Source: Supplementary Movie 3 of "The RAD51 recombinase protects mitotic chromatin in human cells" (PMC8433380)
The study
The authors ask whether RAD51, a DNA repair and replication protein, has a role in mitosis when DNA replication is incomplete. They use inhibitors, depletion and RAD51 mutants, including a mutant that cannot be phosphorylated at serine 14 (S14A), and film cells dividing.

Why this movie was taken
It is one of three representative movies comparing parental HEK293 cells, a gene-edited RAD51 S14A/- line, and that mutant line with wild-type RAD51 stably added back (S14A+WT). This one shows the S14A+WT line. Cells were synchronised by double thymidine block and release, held at G2/M for 5 h with the CDK1 inhibitor RO3306, then released and filmed live on a confocal microscope. Histone H2B is tagged with mCherry (red, chromatin) and Lamin B1 with GFP (green, nuclear envelope). Single panel; images about 4.5 min apart; printed clock 0 to 85 min. Scale bar 5 µm.

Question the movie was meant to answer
How does a cell of this line go through mitosis after release, and how long does it take?

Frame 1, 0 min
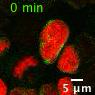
The central cell is still in late G2 or at the very start of prophase, with its nucleus intact. H2B-mCherry, built into nucleosomes, fills a large oval nucleus (roughly 18 by 10 µm, about twice the area of its interphase neighbour's, as expected before division) with only mild texture and no separate chromosomes. Lamin B1-GFP, part of the meshwork lining the inner nuclear membrane, still follows its edge all the way round, though unevenly, so the lamina shows no sign of breakdown.

RO3306 holds cells here by blocking CDK1. Once it is washed out, cyclin B-CDK1 normally drives condensin-mediated chromosome compaction and phosphorylates lamins, so the lamina disassembles and spindle microtubules reach the kinetochores. Anaphase then waits until the spindle checkpoint is satisfied, and lamin B1 reassembles around the daughter chromatin.

Under-replicated DNA could disturb this sequence by leaving sister chromatids linked. The experiment asks whether restoring wild-type RAD51, which can be phosphorylated at S14, gives the mutant line normal timing; that needs comparison with the other two movies.

The neighbours are not in step: one has chromatin packed into a dense, curved bar with no clear lamin rim, so it is probably already in prometaphase or metaphase. It either responded faster to release or escaped the arrest, while the central cell has yet to commit visibly.

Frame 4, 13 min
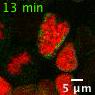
The central cell is now committing to mitosis, moving through prophase toward envelope breakdown. Its H2B-mCherry chromatin has gone from nearly even to coarse clumps with darker gaps, as expected when rising CDK1 activity lets condensins compact the replicated DNA.

The nucleus also loses its smooth outline. A shallow dent on one flank by 4 min soon fills out, while a notch at the far end appears by 9 min and deepens into a cleft between two lobes by 13 min. In other human cells, centrosomal microtubules and envelope-bound dynein indent the prophase nucleus this way and help tear the lamina. That is probably happening here, though without labelled microtubules, a softening lamina over contracting chromatin could also explain it.

Lamin B1 still lines parts of the flanks and base, so disassembly is incomplete, and local rupture can't be excluded.

The neighbour's chromatin remains one curved bar, with no anaphase after 13 min, while the adjacent nucleus stays uncondensed.

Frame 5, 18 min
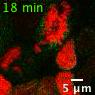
The central cell has entered prometaphase, its nuclear envelope having broken down since 13 min. The lamin B1 that lined its flanks is reduced to scraps at the side and base, with faint signal around the chromatin, as expected when mitotic phosphorylation disassembles the lamina. Its chromosomes, no longer confined, form a ragged mass with projecting arms around a darker centre. Prometaphase chromosomes in other human cells often ring the young spindle this way, so microtubules probably occupy that gap, though they are unlabelled.

A thin strand of chromatin leaves the base and ends in a rounded piece, and a loop extends from the far end. These are probably chromosomes not yet gathered by the spindle, common this early; the piece is still joined to the main mass in this plane, and nothing here marks it as under-replicated DNA.

The neighbour's bar now looks straighter, with a small piece beside it: perhaps an unaligned chromosome, or a change in focal plane. The unequal sizes argue against anaphase.

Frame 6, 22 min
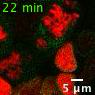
The central cell is still in prometaphase, its chromosomes condensed but not yet gathered into a plate. The H2B-labelled mass has broken up into thick, blunt blocks and arms around a smaller dark centre, as expected if condensins keep shortening the chromosomes while spindle microtubules capture and pull on them. With the spindle unlabelled, some of this regrouping could also be rotation or a focus shift.

Lamin B1 no longer hugs the chromatin. The remaining scraps have given way to faint, diffuse signal beside and below it, consistent with lamina disassembly releasing lamin into the cytoplasm or onto membranes.

The strand that tied the outlying chromatin to the base at 18 min is gone, leaving one rounded piece about 4 µm across, clear of the mass in this plane. That is large for a single chromosome, so it is probably several unaligned ones, or part of another cell.

The neighbour's bar has opened into a lobed, ring-like figure, perhaps a plate turning toward face-on or losing alignment; it does not show two clean anaphase sets.

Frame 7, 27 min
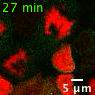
The central cell is in late prometaphase, drawing its chromosomes together toward a plate that has not yet formed. The H2B-labelled blocks and arms of 22 min have merged into one compact arch, its hollow now open toward the base. In other human cells, chromosomes often form an open ring around the spindle before aligning as kinetochores gain attachments to both poles. The hollow is probably where the unlabelled spindle lies, although a tilted ring cut by the focal plane could look the same.

The detached piece is no longer visible where it was. It may have been carried into the mass, perhaps as the arm ending on that side, but it could equally have left the focal plane.

Lamin B1 remains only a faint haze, with no rim around this chromatin, so the lamina is still disassembled. The mitotic neighbour's chromatin has become a clearer V, without two separated sets. Neither cell shows anaphase, which fits chromosomes still aligning under the spindle checkpoint.

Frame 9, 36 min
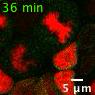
The central cell has congressed most of its chromosomes into a metaphase-like plate, though not yet a tidy one. By 31 min the open arch had closed into a solid H2B-labelled bar, roughly 13-18 min after envelope breakdown. At 36 min the bar is about 14 µm long, with a narrow waist and forked ends. Kinetochores are probably becoming bi-oriented, with balanced pulling and polar ejection forces centring the chromosomes. The prongs may be chromosomes still aligning or arms splaying from the plate's edge. They aren't separating sister sets, so anaphase has not begun.

The plate has also turned slightly since 31 min, perhaps as cortical dynein pulls on astral microtubules, though cell movement could do this too.

The intact nucleus beside it keeps a lamin B1 rim, so the missing rim around the plate reflects disassembly rather than lost signal. The mitotic neighbour's chromatin is now a curved band with a faint side arm, still without anaphase after 36 min. Unaligned chromosomes could be sustaining its checkpoint.

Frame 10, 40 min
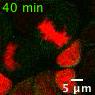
The central cell remains in metaphase, or very late prometaphase, and is still tidying its plate 22-27 min after envelope breakdown. The deep fork at the end nearest the intact nucleus has mostly filled in, leaving a solid H2B-labelled bar still about 14 µm long, with short projections along its flanks. The former prongs were therefore probably chromosomes or arms being drawn in as kinetochores became bi-oriented, though plate tilt could contribute. No gap has opened between sister sets, so cohesion is evidently holding; one or a few poorly attached kinetochores could be enough to keep the checkpoint on.

The plate has also shifted about 3 µm and rocked back by about 10°, undoing the turn it made between 31 and 36 min, while the intact nucleus moved the other way. This isn't simple stage drift; the spindle may be swinging to and fro under opposing cortical pulls, or the whole cell may be moving.

The mitotic neighbour has narrowed its band and its side arm has shrunk to a faint stub, suggesting late congression there too, or a focus change. It remains without anaphase after 40 min.

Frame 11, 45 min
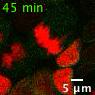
The central cell is still in metaphase, 27-32 min after envelope breakdown, and its sister chromatids remain together. The H2B-labelled plate is still one solid bar 14-15 µm long, but most of its flank projections have smoothed out, as expected if late chromosomes have settled at the equator. A faint strand beside the end nearest the intact nucleus may be a chromosome arm or a straggler partly out of focus. Since no gap has opened, the checkpoint is probably still holding, or has only just been satisfied.

The plate has moved another 3-4 µm and swung about 12° the opposite way from its last turn, while the intact nucleus barely moved, so the spindle or the whole cell is rocking rather than turning steadily.

The mitotic neighbour has changed more: its single band is now two masses, centred about 5 µm apart and joined at a broad contact. They are offset, unequally bright and not parallel, so this looks more like a twisted or tilted plate than sister sets parting, and the contact does not establish a DNA bridge.

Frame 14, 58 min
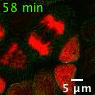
The central cell has entered anaphase, with its sister chromatids released and carried apart. Its H2B-labelled plate was still one solid bar at 54 min, but by 58 min it is two roughly parallel sets about 10 µm apart, separated perpendicular to the plate. Anaphase therefore began between these times, 36-45 min after envelope breakdown. The checkpoint has presumably been satisfied, letting APC/C activate separase to cut cohesin. Kinetochore microtubule shortening and spindle elongation probably both drive the separation, which averaged at least 2 µm/min.

A short prong on one set points into the midzone, probably a trailing chromosome arm. One or two very faint, thin H2B strands also span the midzone, far dimmer than the sets. They could be trailing arms or fine chromatin threads still being pulled free; no thick bridge is present, and ultrafine DNA bridges lack histones and would be invisible here. Lamin B1 shows no clear rim around either set, so lamina reassembly isn't yet evident.

The mitotic neighbour's masses keep changing arrangement without parting steadily, which fits a tilted or misaligned plate better than anaphase.

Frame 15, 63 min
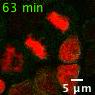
The central cell has moved into late anaphase, or anaphase-telophase transition, still driving its two chromosome sets apart but more slowly, and lamin B1 is starting to return to them. Their centres are now about 14 µm apart, up from 10 µm. That is roughly 0.8 µm/min, against at least 2 µm/min before, and both sets moved outward. This fits the usual shift from chromosome-to-pole movement toward spindle elongation, probably by midzone microtubule sliding and cortical pulling, although the poles are unlabelled.

Each H2B-labelled set has become a smoother bar. The prong and faint strands seen at 58 min are gone, supporting trailing arms rather than a trapped chromosome, and the midzone shows no H2B bridge in this plane.

Faint lamin B1 now lines parts of both sets, strongest toward the poles and at the tips, while the mitotic neighbour's chromatin has none. As CDK1 activity falls, lamins and their membrane partners are dephosphorylated and bind chromatin again; in other human cells B-type lamins gather first on the peripheral 'noncore' regions of the segregated chromosomes (PMC11926407). The rim is incomplete, and cytokinesis can't be judged without a membrane label.

The mitotic neighbour's chromatin is now a bar with a dimmer loop, without clean separation.

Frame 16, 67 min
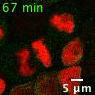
The central cell is reaching the end of anaphase and probably entering telophase, with the lamina spreading over its daughter chromatin. Its H2B-labelled sets are about 15 µm apart, up from 14 µm, so separation has slowed to roughly 0.2 µm/min, as expected when spindle elongation is nearly complete. The midzone still shows no chromatin bridge.

The set farther from the mitotic neighbour has broadened, with a dimmer hollow on its pole-facing side. Chromosomes often curve around the spindle pole at this stage, though tilt or early decondensation could look similar. The other set remains a dense bar.

The sets have also lost their parallel alignment, opening to an angle of nearly 40° as the ends nearer the intact nucleus spread. The daughters may be pivoting as the midzone is pinched, but no membrane label shows a furrow. Faint lamin B1 now edges about three-quarters of each set, including part of the midzone-facing side, but it is still broken and weaker than around the intact nucleus.

The mitotic neighbour's chromatin becomes a narrow-waisted, hooked mass and the gap to the nearer daughter closes by about 3 µm, without clean sister separation.

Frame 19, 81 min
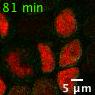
The central cell has passed through telophase and is rebuilding two daughter nuclei. The daughter farther from the mitotic neighbour lost most of its pole-side hollow by 72 min, rounded up by 76 min, and is now a smooth oval of about 8 by 11 µm with dimmer, more even H2B signal. Falling CDK1 activity and phosphatases such as PP2A probably allow decondensation, envelope sealing and nuclear import, which swells the nucleus.

Its sister has dimmed to nearly the same H2B brightness but thickened only slightly and remains a curved bar; it is probably a flattened nucleus seen edge-on, rather than one with delayed decondensation. The thin lamin B1 edging that first appeared at 63 min now runs round nearly all of both daughters, though still faint and uneven, consistent with a lamina that has been filling in for about 18 min. Their centres are only 1-2 µm farther apart, and no H2B bridge or micronucleus is visible in this plane.

The mitotic neighbour's chromatin shifts from a faint, broad C to an L without clean anaphase after 81 min. A sustained checkpoint is possible, but its dimming suggests focus change too.

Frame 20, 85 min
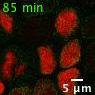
The central cell's two daughters are in early G1 or finishing telophase, still rebuilding their nuclei. The narrower daughter has straightened from a curved bar into a blunt oblong, thickening from about 4.6 to 5.1 µm. This fits decondensation and swelling by nuclear import. Its H2B signal is now as dim as its oval sister's, so the difference in shape probably reflects viewing angle more than delay. Lamin B1 outlines nearly all of both daughters but remains fainter than around the intact nucleus, so the lamina is probably still maturing. The daughters' centres are now about 18 µm apart, up from under 17 µm, perhaps as the two cells re-spread. No H2B bridge is visible in this plane.

The mitotic neighbour's L has split into a long mass and a smaller, dimmer piece. Their unequal sizes suggest unaligned chromosomes or a tilted plate, but anaphase partly out of focus can't be excluded.

The central cell thus took 36-45 min from envelope breakdown to anaphase, began regaining lamin B1 within 5-9 min, and needed about 25 min to form recognisable nuclei. The neighbour shows no clear anaphase in 85 min, so one successful division can't establish normal timing for the wild-type add-back line.

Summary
Once CDK1 is freed from RO3306, chromosomes condense, the lamina disassembles, and anaphase waits for the spindle checkpoint. The central cell completes this sequence. Its nucleus is intact at 0 min with lamin B1 all round its edge, its chromatin coarsens by 13 min, and its envelope breaks down between 13 and 18 min. Scattered H2B-labelled chromosomes at 22 min gather into a bar by 31 min and a nearly tidy plate by 40-45 min, probably as kinetochores bi-orient on the unlabelled spindle. The sister sets separate between 54 and 58 min, implying that APC/C and separase had acted. They move about 10 µm apart, then 14 µm at 63 min and 15 µm at 67 min, slowing as expected when spindle elongation ends. Faint, thin H2B strands cross the midzone at 58 min and are gone by 63 min. Lamin B1 starts returning to the chromatin by 63 min, toward the poles first, and edges nearly all of both daughters by 81 min while the chromatin decondenses. At 85 min two daughter nuclei are re-forming about 18 µm apart, with no H2B bridge in the imaged plane. A neighbour stays mitotic without clear anaphase.

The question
The movie answers partly. One S14A+WT cell goes through every stage in order, taking 36-45 min from envelope breakdown (13-18 min frames) to anaphase (54-58 min) and roughly 60-65 min to recognisable daughter nuclei (76-81 min). The 22, 40, 63 and 85 min frames show prometaphase, metaphase, late anaphase and nuclear re-formation. In the companion movies, the parental cell takes a similar time (roughly 32-45 min), whereas two S14A cells take about 80-90 and 105-110 min. The central cell therefore behaves like the parental cell, as expected if wild-type RAD51 restores timing. Anaphase onset is clear; envelope breakdown and lamina reassembly are less exact because lamin B1 is faint. The clock's zero may not be the moment of release. One cell per movie, beside a neighbour here that does not clearly divide, cannot give the line's typical timing; rescue needs many cells.

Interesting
The neighbour has condensed chromatin from 0 to 85 min without clean anaphase, while the central cell finishes. Its chromatin alternates between bars and open, ring-like figures. This could mean a tilting or misaligned plate, checkpoint arrest, or drug and light stress. I am fairly sure of the delay, unsure of the cause. Z-stacks with kinetochore MAD1 or MAD2, plus MPS1 inhibition, would test for checkpoint arrest.

The central plate rocks to and fro by about 10° between 31 and 45 min, shifting 3-4 µm per frame late on, while the adjacent nucleus moves differently or barely at all. Cortical dynein may be repositioning the spindle, or the whole cell may be moving. The motion is clear, its source is not; labelling tubulin and membrane, then perturbing dynein or LGN, would help.

The faint strands at 58 min could be trailing chromosome arms or short-lived chromatin threads. The parental cell also shows a faint link in its first anaphase frame, so they are probably not a defect. Confidence is low at this resolution; staining for PICH or BLM in fixed anaphases of all three lines would show whether DNA links persist.

